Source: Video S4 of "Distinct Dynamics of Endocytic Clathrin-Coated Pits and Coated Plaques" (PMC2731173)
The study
The authors film fluorescently tagged clathrin and its partner proteins in living cultured mammalian cells, on the free (top) and adherent (bottom) surfaces, and measure how long each fluorescent spot lasts and how bright it becomes. Clathrin coats capture patches of membrane for uptake into the cell.

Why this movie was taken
It compares two cell lines side by side. Left: a U373 cell (human astrocyte line). Right: a BSC1 cell (monkey kidney line). Both are untreated and stably express σ2-EGFP, the small chain of the adaptor AP-2 fused to EGFP, shown in greyscale. AP-2 joins clathrin coats at the plasma membrane and is not directed to internal membranes, so it marks coats at the cell surface. The focus is on the bottom surface, against the coverslip. Spinning disk confocal, 70 ms exposures, one frame every 10 s, 80 frames (about 800 s). The printed clock reads hours:minutes:seconds. No scale bar is shown.

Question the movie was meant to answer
How do AP-2 spots on the adherent surface behave over time in each cell line, in lifetime, brightness, size and movement, and do the two lines differ?

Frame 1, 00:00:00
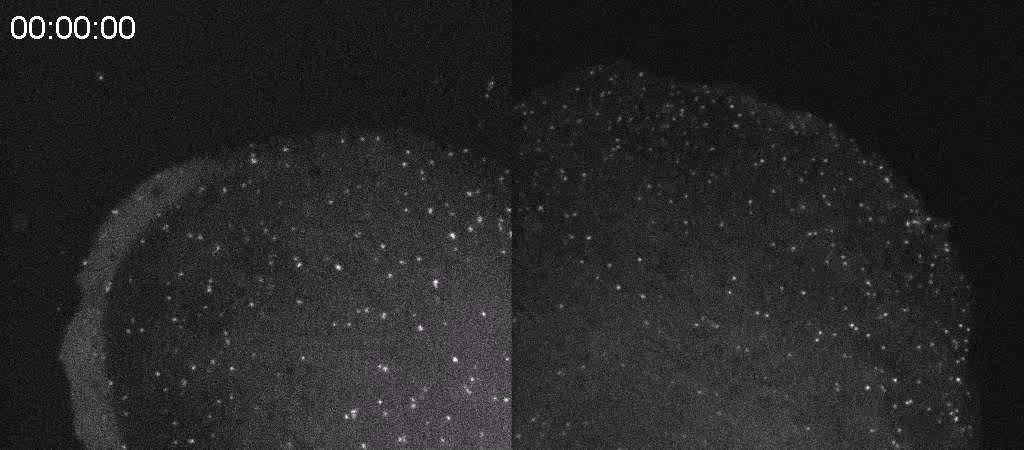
Both cells are carrying out clathrin-mediated uptake on the membrane pressed against the coverslip, and each spot is a cluster of AP-2 within a coat. From other work, AP-2 binds PI(4,5)P2 and cargo tails at the inner face of the membrane and recruits clathrin. The lattice then curves into a pit over roughly a minute, dynamin cuts the neck, and the coat comes apart, so σ2-EGFP should brighten and then vanish. Some adherent surfaces also carry larger, flatter, long-lived coats (plaques). Filming every 10 s tests whether either line makes them, though it will sample the briefest coats poorly.

At the start, both cells hold many separate, mostly near-diffraction-limited AP-2 spots of unequal brightness, as expected if coats are at different stages of assembly. The BSC1 cell has them crowded toward its margin; in the U373 cell they are scattered more sparsely, a few being brighter or closely paired. Unassembled AP-2 probably gives the haze, stronger toward the cell bodies where more cytosol lies in the focal slice. The U373 cell's hazy edge band, with few spots, is probably a thicker lamellipodium or ruffle. One frame cannot separate a young pit from a persistent coat, so lifetimes remain open.

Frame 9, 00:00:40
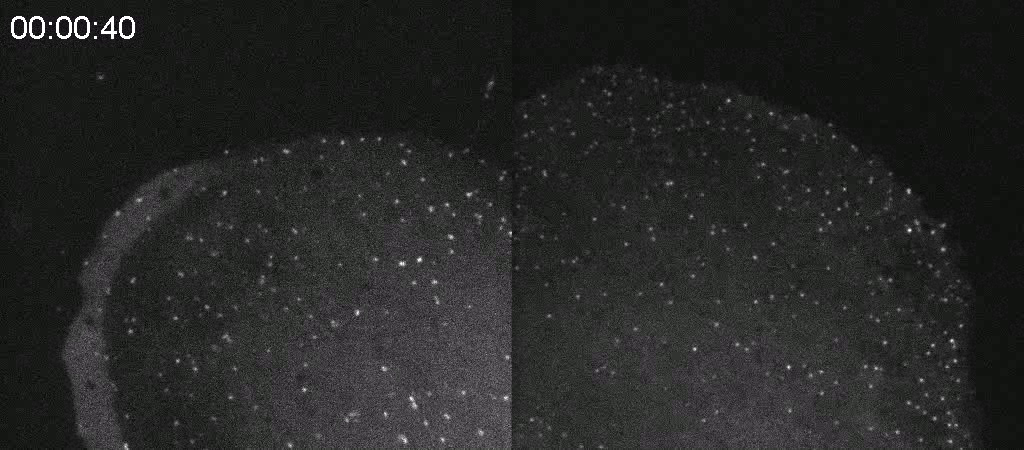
Both cells are replacing coats on the adherent membrane within tens of seconds, and the BSC1 cell does so faster, while totals stay roughly steady, so coat initiation about balances coat loss. About a third of BSC1 coats present at the start still have AP-2 at their site by 40 s, some of it from new neighbours, against about two thirds in U373. Toward the BSC1 lateral margin, a short row of AP-2 spots fills in by 20 s, then dims unevenly by 30 to 40 s. That could be pits pinching off and uncoating, or small assemblies that aborted; AP-2 alone cannot tell them apart.

The U373 cell loses a few of its brightest spots, and a pair that is faint in its interior at the start brightens by 30 s, so brightness there does not by itself mean a persistent plaque. Most other U373 coats stay in place throughout, but 40 s is within an ordinary pit's lifetime. Neither line shows convincing coat travel, and both margins hold nearly still, so the turnover is not due to cell movement.

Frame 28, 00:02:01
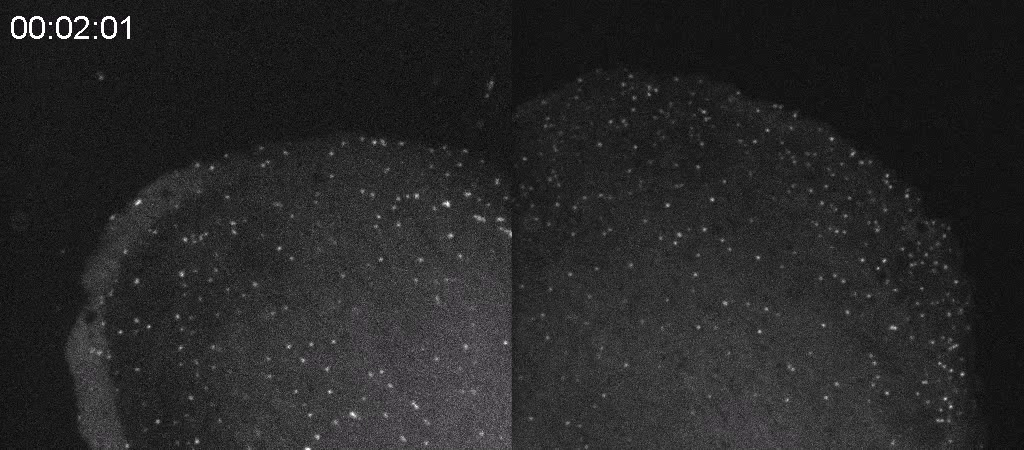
Both lines go on replacing their surface coats, and several U373 coats can now be followed to their end. The bright U373 pair stays fixed and near full brightness until 1:21; one member is gone by 1:51, while the other fades more slowly and leaves weaker AP-2 at 2:01. Both were already faint at the start, so they lasted over 100 s, a slow course for a pit but one that still ends in loss, unlike a stable plaque. In the upper interior, a bright coat is lost by about 1:11 and AP-2 returns at the same place from 1:31, which suggests a second pit at a reused site. The small cluster changes membership as neighbouring coats appear and fade, so it too is probably a site of repeated initiation.

One U373 coat nearer the upper margin persists throughout and brightens slowly over 80 s, so slower assembly, or a longer-lived coat, remains possible. BSC1 interior coats have mostly been replaced, while its margin stays densely supplied. The U373 edge band becomes dimmer and patchier as its outer margin draws in slightly, consistent with a lamellipodium or ruffle thinning and retracting.

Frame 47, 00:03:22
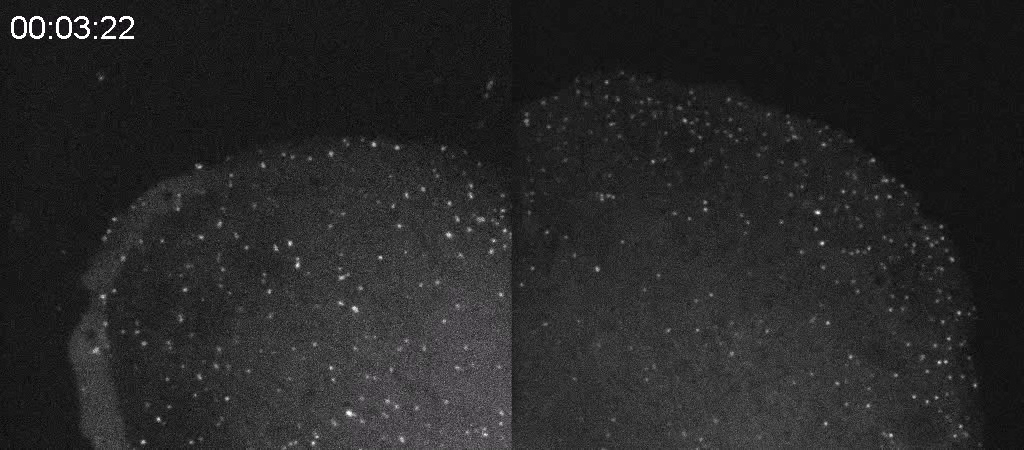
Both lines still renew their adherent-surface coats, and several U373 coats now show the expected asymmetry of slow AP-2 gain and faster loss. One interior coat is already present at 2:01, brightens through 2:42 to 3:02, then is gone by 3:22. Another appears faintly by 2:11, grows in place until 3:02 and is reduced to dim remnants by 3:22. Growth over tens of seconds followed by loss within about 20 s fits progressive lattice assembly, then scission and uncoating, though AP-2 alone does not show scission.

The slowly brightening U373 coat nearer the upper margin dims after about 2:11, leaving weaker signal at its site, which weakens the case for a stable plaque. Another coat beside it, and a bright site deeper in the cell, last the full 80 s, so longer-lived coats or rapid reuse of sites remain possible. BSC1 coats also turn over, sparsely in the interior and densely near the margin, with no obvious larger, persistent class.

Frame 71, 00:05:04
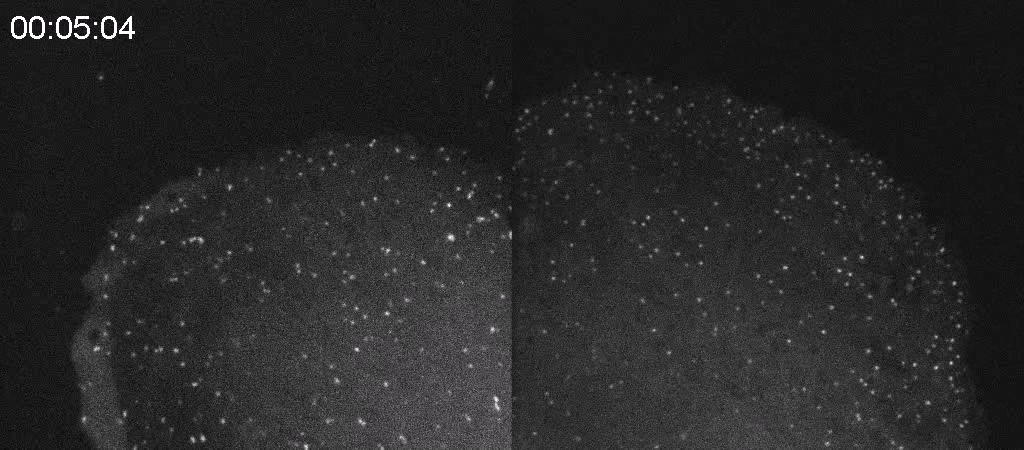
Both lines keep turning over AP-2 coats on the adherent membrane, but the U373 coats do not share one time course. One U373 interior coat grows in place from 3:22 to 4:23, dims sharply by 4:44 and is gone by 5:04, again fitting assembly followed by scission and uncoating. Another stays bright until 3:53 and has vanished by 4:13, while an elongated spot, probably two unresolved coats, fades gradually over about a minute.

The brightest site in the upper interior persists for the full 100 s, longer than most neighbours, its AP-2 fluctuating between frames without a clear loss. That could be a long-lived coat or overlapping pits at one site; 10 s sampling cannot decide. Deeper in the cell, a three-member cluster brightens and largely fades, and a tight row is bright toward the lateral margin by 5:04, so initiation remains locally clustered.

The U373 hazy edge band, which held few coats at the start, now carries many along its upper part while its outer margin creeps inward. Coats are therefore starting on membrane that had little initiation, perhaps as it thins or settles on the glass.

BSC1 coats remain small and separate and are replaced faster: most present at 3:22 are gone within 40 s.

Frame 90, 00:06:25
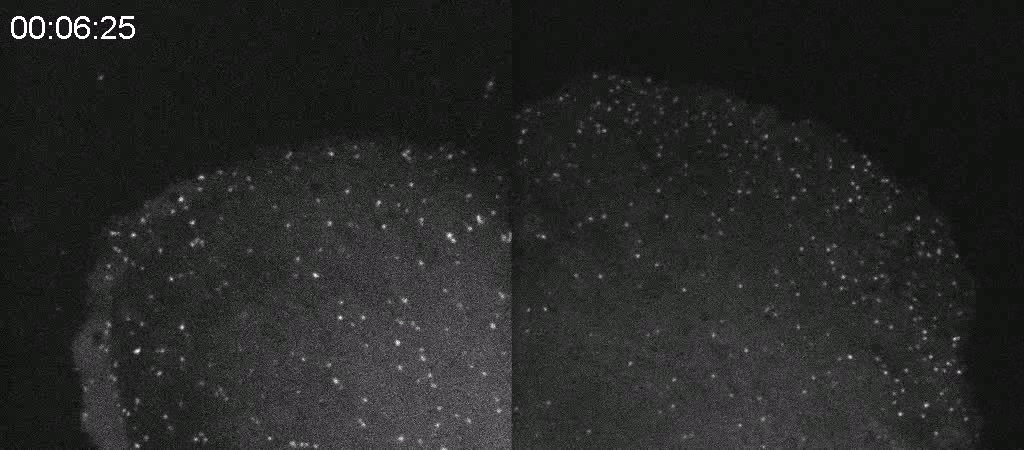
Both lines keep turning over surface coats, and the long-lived site in the upper U373 interior now looks more like reuse than a plaque. It fluctuates but stays bright until about 5:44, falls to about half by 5:55 and 6:05, then returns by 6:25 as an elongated or double AP-2 signal. Recovery in a changed shape suggests successive or overlapping pits forming almost side by side, though one coat losing and regaining AP-2 is not excluded.

Other U373 coats show assembly and loss. One deeper coat is faint at 5:04, peaks around 5:44 to 5:55 and is gone by 6:25; another is bright at 5:14 and nearly lost by 5:24. A third gains AP-2 over the interval and is still bright at 6:25, while a deep elongated group lasts until 6:05 and then largely disappears. So U373 lifetimes vary, but over half of its coats outlast a minute, whereas few BSC1 coats do.

BSC1 coats remain small and separate; a dense group near its lateral margin brightens, then disperses through replacement rather than obvious coat travel.

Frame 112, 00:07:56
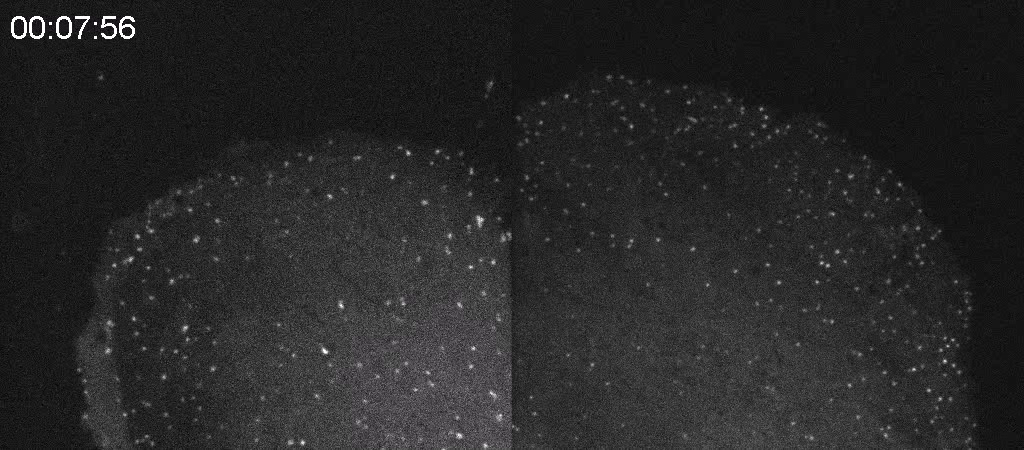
Both lines keep replacing surface coats, and the U373 cell shows uneven lifetimes most clearly. One U373 interior coat gains AP-2 in place from 6:35 until 7:26, dims by 7:36 and is gone by 7:56, fitting about a minute of assembly before scission and uncoating. Another is still bright at 6:35 but lost by 6:55, while one deeper coat, faint from 6:35, gains AP-2 for about 80 s and becomes the brightest nearby by 7:56.

In the upper interior, the double site stays bright through 7:06, then loses one member by 7:26 and dims further by 7:56. The two halves ending separately supports adjacent pits over a single plaque. A compact cluster beside it outlasts the interval, so a longer-lived coat or continual reuse of a hotspot remains open there.

BSC1 coats stay small, separate and margin-rich, turning over without visible travel. The U373 upper edge extends a shallow, spot-poor hazy fringe, probably a lamellipodium, while its lateral margin goes on creeping inward.

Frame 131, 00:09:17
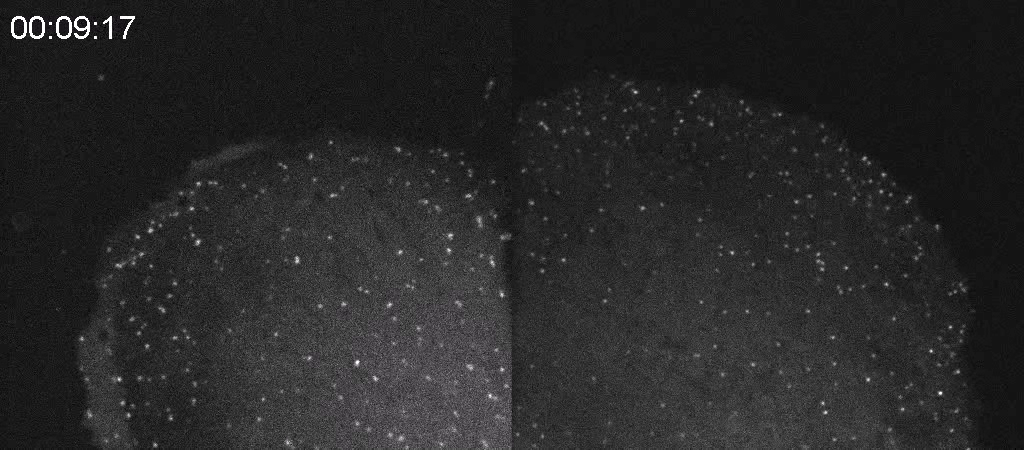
Both lines keep turning over surface coats, and the U373 cell again shows gradual AP-2 gain and abrupt loss. Its brightest deep coat at 7:56, after some 80 s of growth, loses about 40% of its AP-2 by 8:06 and is gone by 8:27, fitting scission and uncoating. Nearby, another coat grows from a faint spot at 7:56 to the brightest in that region by about 9:07 to 9:17, a similarly slow assembly. In an upper interior cluster, one coat is lost between 8:47 and 8:57 while its neighbour, a separate pit, keeps gaining AP-2.

The compact U373 cluster carried over from before 7:56 holds its place and is only moderately weaker by 9:17. Having lasted over 150 s, it remains the best candidate here for a longer-lived coat, though overlapping pits could look the same. BSC1 coats stay small and separate, without obvious travel or large persistent coats.

The U373 upper fringe condenses into a brighter, spot-free strip, probably a lamellipodium folding into a ruffle; cytosolic AP-2 in thicker cytoplasm would explain the haze.

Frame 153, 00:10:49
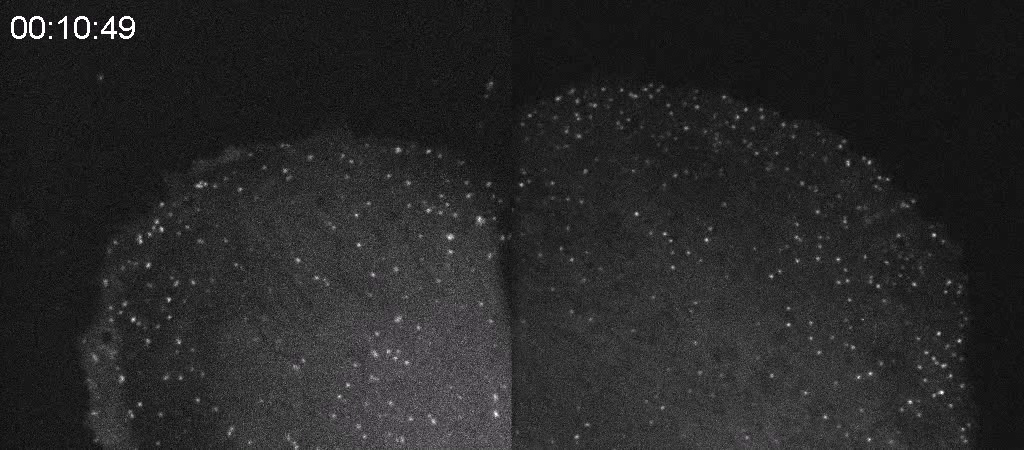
Both lines keep replacing their surface coats, while a few upper U373 sites hold AP-2 longer than their neighbours. The bright deep U373 coat at 9:17 dims sharply by 9:28 and is gone by about 9:38, repeating the slow-gain, fast-loss pattern. Another, already present at 9:17, brightens through 9:58, weakens by 10:18 and is gone by 10:49, showing more gradual loss. Meanwhile, a new deep group is evident by 10:49.

One bright upper U373 site and a compact cluster near it hold their places for all 90 s, so longer-lived coats remain possible there. The cluster's uneven brightness also allows overlapping pits at a hotspot.

BSC1 coats stay small and separate, becoming locally dense near the lateral margin. There the cell extends a hazy, spot-poor lobe, probably a lamellipodium. The U373 strip spreads along the edge by 10:18, then grows fainter and patchier, consistent with a transient ruffle. The U373 cell is also pulling in on both sides: the hazy-band margin keeps retreating, and the opposite margin withdraws, opening a widening cell-free gap. Retraction of the adherent footprint therefore accompanies ordinary coat turnover.

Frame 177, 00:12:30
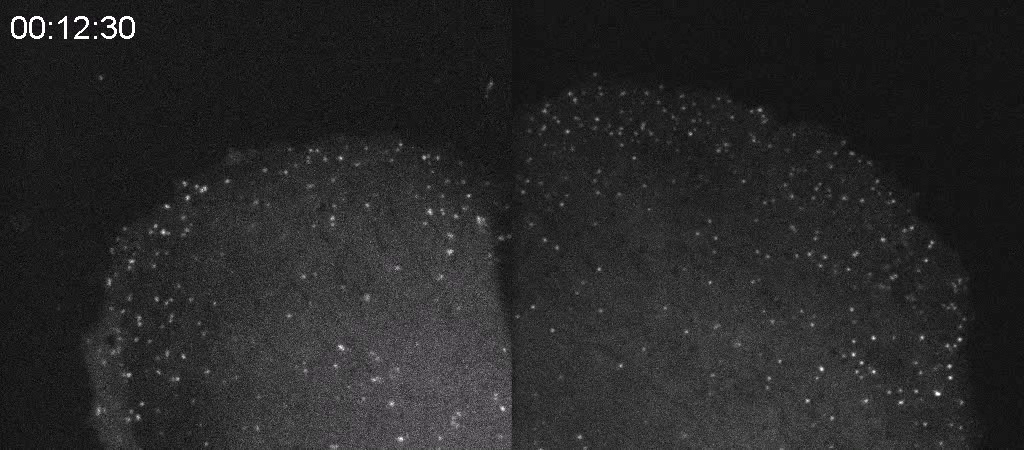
Both lines keep replacing surface coats, and reuse of neighbouring sites now better explains one of the persistent U373 signals. The bright upper U373 coat at 10:49 is weak by 11:09, while AP-2 brightens at a spot just beside it through 11:19 and then dims by 11:39. Both sites carry AP-2 again by 12:00, the second brightening to 12:30, so two adjacent sites probably start successive pits. The compact cluster nearby does outlast all 100 s, but its shape and brightness change, leaving overlapping pits or a longer-lived coat possible.

Deeper in U373, the group seen at 10:49 largely disperses by 11:19. One coat, faint at 11:39, brightens by 12:10 and is gone by 12:30, fitting assembly then uncoating, while another just below it grows to become the brightest locally.

BSC1 coats stay small and margin-rich, turning over without visible travel. The U373 upper ruffle shrinks to a compact remnant and fades. The U373 margin opposite the hazy band keeps withdrawing, except at a small tip where coats remain. That tip is probably still anchored to the glass, and the compact AP-2 cluster lies just inside it.

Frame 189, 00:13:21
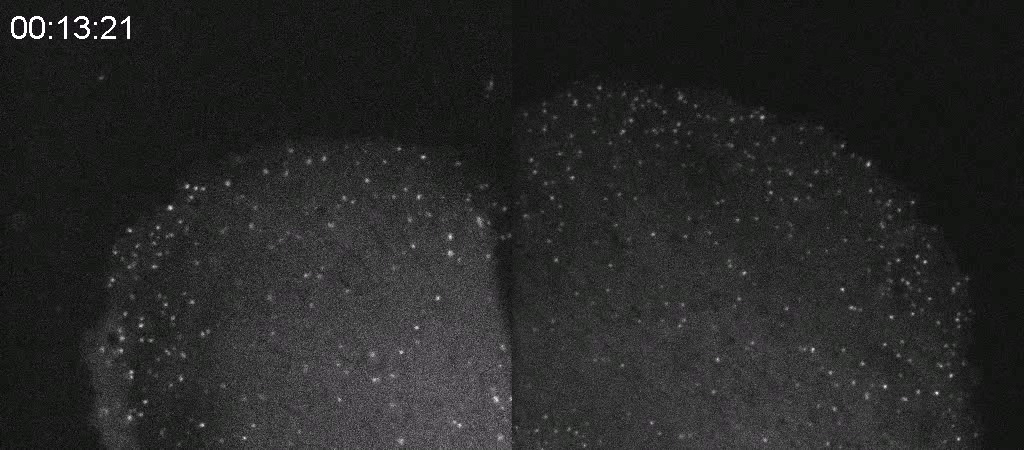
Both lines are still replacing AP-2 coats as filming ends, and this interval shows BSC1 coats following the same gain-then-loss course as U373 coats, only faster. One BSC1 interior coat brightens from 12:30 to 12:50, then is nearly gone by 13:01, consistent with scission and uncoating. A brighter one nearer the margin fades more gradually, until about 13:11. Another appears by 12:50, a second forms beside it by 13:01, and both stay in place to 13:21, so adjacent initiation is not special to U373.

The bright deep U373 coat of 12:30 stays bright to 12:50, weakens by 13:01 and is gone by 13:11. A pair just inside the withdrawing U373 margin lasts all 50 s, still within ordinary pit lifetimes.

Across the movie, most coats in both lines are small and nearly stationary, but they do not last equally long. About 60% of U373 coats are still in place after a minute, against about 20% in BSC1, allowing for chance overlap. A few U373 sites persist for many minutes, perhaps through reuse, but neither line shows an obvious population of large, stable plaques.

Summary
AP-2 gathers cargo and clathrin at the plasma membrane. From other work, the pit then pinches off and its coat comes apart. Throughout the 13 min 21 s, both lines kept starting and losing coats on the adherent membrane at roughly constant numbers. Many U373 coats gained AP-2 in place over tens of seconds to about 80 s, then lost most of it within 10 to 20 s (2:11–3:22, 6:35–8:27). A BSC1 coat brightened from 12:30 to 12:50 and was nearly gone by 13:01. This fits assembly, scission and uncoating, although AP-2 alone does not show scission.

The two lines differed in pace. Allowing for chance overlap, about 58% of U373 sites still carried AP-2 after 60 s, against about 18% in BSC1. Two neighbouring sites in the upper U373 interior carried AP-2 for most of the movie. One was almost empty at 1:11–1:21 and dipped at 5:55 and 11:09, suggesting reuse; the other never clearly emptied.

The U373 cell also retracted. Its hazy-band margin crept inward by six to seven spot widths, and its opposite margin withdrew from about 9:00. The upper part of the band faded and filled with coats.

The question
In both lines, most AP-2 spots are small, near-diffraction-limited and nearly fixed, apart from slow drift with retracting edges, and neither shows a population of large, stable plaques. They differ in lifetime. Among spots seen to start and end and lasting at least 30 s, the median is about 60–70 s in U373 and 40 s in BSC1; roughly a quarter of the U373 spots exceed 2 min, against 2–5% in BSC1. Published BSC1 coats are canonical pits lasting typically 30–90 s on both surfaces, whereas HeLa cells also make plaques on the adherent one (PMC2868873). BSC1 here fits that picture, its values probably shortened by spot detection and 10 s sampling. U373 looks like slower pits plus a few persistent sites, which are brighter and slightly wider than ordinary spots, as unresolved neighbours or larger coats would be. Tracking can merge successive pits, so the longest lifetimes are upper limits. One cell per line, and unknown relative expression and display scaling, prevent a firm comparison of lines or of brightness.

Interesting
1. The recurrent U373 sites may be endocytic hotspots, held by cortical actin, adhesions or local PI(4,5)P2, while one may be a true long-lived coat. It lies just inside a tip that stays behind as the margin withdraws, so adhesion is worth testing. I am confident that the sites persist, but unsure why. Imaging every 1–2 s with dynamin2 or auxilin would count scission and uncoating. Clathrin-rich reticular adhesions lack focal-adhesion proteins (PMC10920918), so integrin β5 should be imaged alongside paxillin.

2. Within the outer U373 edge zone, coat density about triples, from 0:00 to 9:28, while the margin retreats; BSC1 marginal density hardly changes. Protruding, actin-rich membrane may disfavour initiation until it settles, or retraction may lower tension, which opposes clathrin polymerization in vitro (PMC4346611). The increase is clear, the cause a guess. A membrane dye, LifeAct and AP-2 imaged together by TIRF, with Arp2/3 inhibition and a tension reporter, would separate these.

3. A dark round void in the lower U373 edge band moves inward between 3:22 and 13:21 roughly in step with the retreating margin, so it is probably carried with the cortex. A macropinosome excluding cytosolic AP-2 could explain it; confidence is low, since a membrane gap could look similar. Uptake of 70 kDa dextran would test this.

